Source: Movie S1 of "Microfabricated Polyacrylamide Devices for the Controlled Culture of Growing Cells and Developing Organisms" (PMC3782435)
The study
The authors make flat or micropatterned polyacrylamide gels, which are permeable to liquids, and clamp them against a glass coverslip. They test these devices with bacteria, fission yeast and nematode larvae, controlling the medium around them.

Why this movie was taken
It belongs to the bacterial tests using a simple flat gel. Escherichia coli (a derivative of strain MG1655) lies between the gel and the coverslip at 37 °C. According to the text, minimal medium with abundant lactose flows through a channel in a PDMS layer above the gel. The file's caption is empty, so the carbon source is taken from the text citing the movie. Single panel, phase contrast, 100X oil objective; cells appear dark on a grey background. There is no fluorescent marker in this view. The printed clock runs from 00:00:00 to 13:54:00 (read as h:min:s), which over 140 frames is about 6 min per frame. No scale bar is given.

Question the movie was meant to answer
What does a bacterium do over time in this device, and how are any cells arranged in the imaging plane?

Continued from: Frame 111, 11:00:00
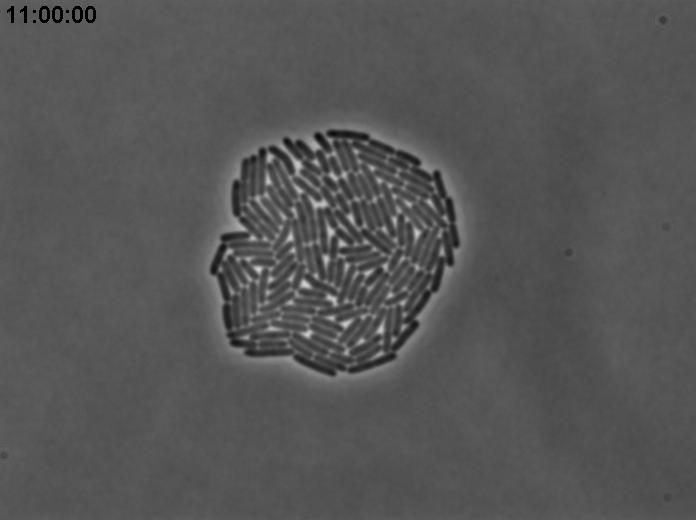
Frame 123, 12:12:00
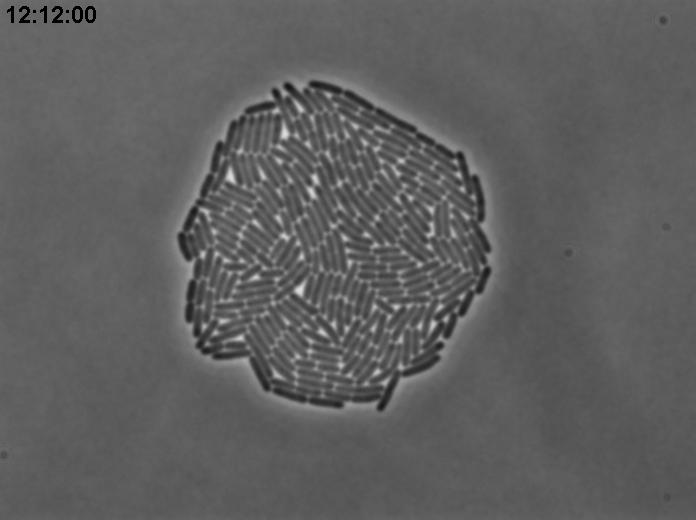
The colony is still growing exponentially, and its lengthening rods have pushed the old cleft out until the rim is nearly continuous. Length rose by about a third and width by a quarter, or roughly 70% in area over 72 minutes. A 90-minute doubling predicts 74%, so probably 250 or more cells still show no clear nutrient limitation.

The cleft narrowed by 11:12 and was nearly gone by 11:36 as rows behind it advanced and its facing edges met. Compression can therefore erase a fold as well as deepen one.

New septa kept creating hinges at the rim. The long lower-edge rod split by about 11:12; one daughter swung progressively outward and still protrudes. Below the former cleft, a long edge rod bent by 12:00, and its two pieces formed an outward point by 12:12.

Inside, many rods form parallel patches, probably favoured by side-to-side packing, while a triangular void persists between mismatched patches. Everything stays in focus, consistent with one layer.

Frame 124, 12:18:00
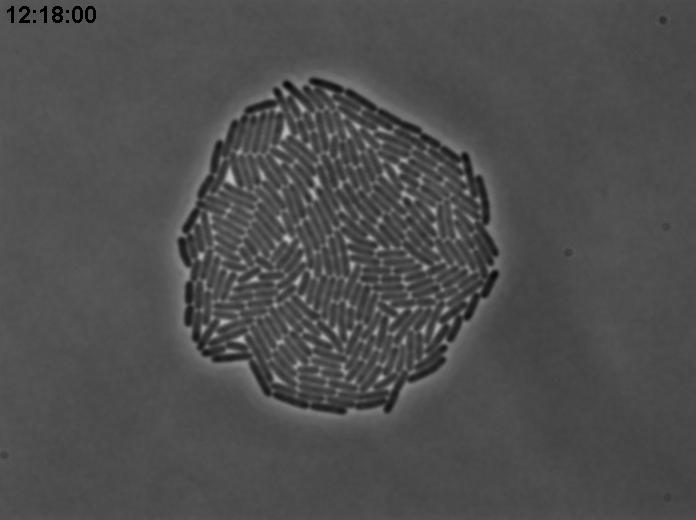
The colony keeps growing, and a division has now partly filled the triangular void. A rod bordering it, faintly notched near its middle at 12:12, has become two. One daughter stays in place, while the other swung by about 25-30° within six minutes into the opening and now lies almost parallel to the neighbouring row, leaving only a narrow gap. The fresh septum thus acted as a hinge, and compression from elongating neighbours probably turned the freed daughter where resistance was lowest, as at the earlier pocket. Field dimming makes every gap look fainter, but a cell body now occupies this space. Other gaps persist near the upper edge and on the flank.

Length and width rose by about 2-3%, or roughly 5% in area. This is near measurement error but matches a 90-minute doubling, so nothing suggests nutrient limitation.

At the outward point below the former cleft, the lower rod slid slightly along the rim and its gap from its partner widened, supporting completed separation. The protruding lower-edge daughter kept its angle, so its swing has paused. All cells remain in one focal plane.

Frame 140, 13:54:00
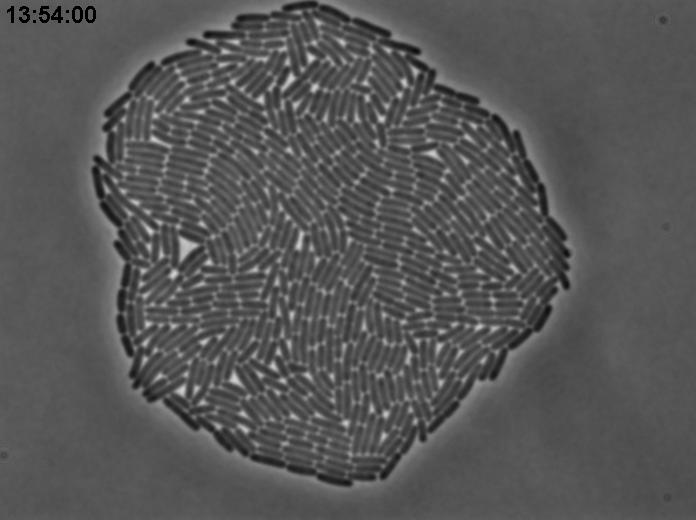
The colony doubles once more without visible slowing, reaching roughly 550-600 cells. Length and width rose by about 45-50% in 96 minutes, so area grew roughly 2.1-fold, matching the 2.09-fold expected for a 90-minute doubling. Lactose medium therefore seems to keep reaching even the centre through the gel, although the frames cannot show lac expression itself.

Outward push again erased folds and made new ones. The lower-flank notch closed by about 12:48 as its edge rods aligned, and the advancing rim largely caught up with the protruding lower-edge daughter. On the upper flank a cleft formed by 13:06, with one rod jutting out, then was mostly filled between 13:42 and 13:54 as the rods bordering it turned and slid into it. On the opposite flank a crosswise rod stuck out from 12:24 until about 13:42, then turned toward the rim as that edge folded inward. A triangular void widened behind it, probably because mismatched patches moved apart.

Every cell stays in focus, apparently in a single layer. Under agarose, a second layer shows as a sudden drop in the rate of area growth (PMC4208374); none appears here, so the descendants probably still spread in one plane.

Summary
One *E. coli* rod, held between glass and a permeable gel, grew into a flat colony. Each cell lengthens at nearly constant width, presumably by adding side wall, then septates near midcell. In *E. coli*, lactose fuels this through LacY and LacZ, though neither is visible here. The founder was constricted by 00:18 and was two side-by-side daughters by 00:24. Four cells were present by about 01:48, eight by 03:48, 15 by 05:12, 32 by 06:48, about 100 by 09:54 and roughly 550-600 by 13:54. That is about nine doublings. Cell number and colony area both doubled about every 95 minutes, with no clear slowing.

Growth was also the colony's motor. Elongating rods pushed neighbours until end-to-end chains folded, often at new septa or poles: two-by-two block to open triangle (by about 03:18), paired rows to chevron (05:24–06:06), edge pair folding inward (07:48–08:06). Cells later filled the inner pocket (10:18–10:24) and advancing rows erased the cleft (by about 11:36). The colony became a rounded sheet of parallel patches.

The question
In this device the bacterium grows and divides repeatedly for almost 14 hours, and its descendants form a tightly packed sheet. The movie answers this clearly for growth: 00:00, 04:54, 07:48, 10:06 and 13:54 show one rod becoming a colony of hundreds, and area was still doubling about every 90-95 minutes between 12:18 and 13:54.

It answers the arrangement almost as clearly. At 13:54 individual rods are resolved from rim to centre in one focal plane, with no visible overlap, which strongly suggests a monolayer. Area also keeps pace with cell number; under agarose, colonies that form a second layer show a sudden drop in area growth (PMC4208374), and none appears here. Phase contrast gives no depth measurement, and there is no comparison without gel, so the gel's role is inferred. Lactose use is not tested, and this is one colony.

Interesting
1. Rods at the rim mostly lie along the edge by 13:54 (over 80% within 30° of it), while the interior holds parallel patches oriented differently. Outward push and side-to-side packing could turn edge cells. The pattern is clear; the cause is uncertain. Tracking every cell's orientation on gels of different stiffness and adhesion, against a growing-rod model, would test it.

2. Chains often fold where cells have just separated, and freed daughters can swing within one six-minute step (00:24, 08:18, 12:18), so division may soften the colony by turning stiff rods into hinges. Polar adhesion is another candidate: between glass and agarose it makes sister cells buckle (PMC5856753). I am fairly confident of the association, less of causation. Blocking septation with cephalexin should make long filaments that bend smoothly or buckle at longer wavelengths; adhesin mutants would test the alternative.

3. Division synchrony faded: the second round took about 6 minutes, the third and fourth about 30-35, and the fifth about 50. Small differences in birth size and growth rate probably accumulate, though local pressure or nutrients could contribute. Confidence is moderate, because halos hide interior septa. A membrane dye or FtsZ reporter with lineage tracking would compare cycle times by position and ancestry.

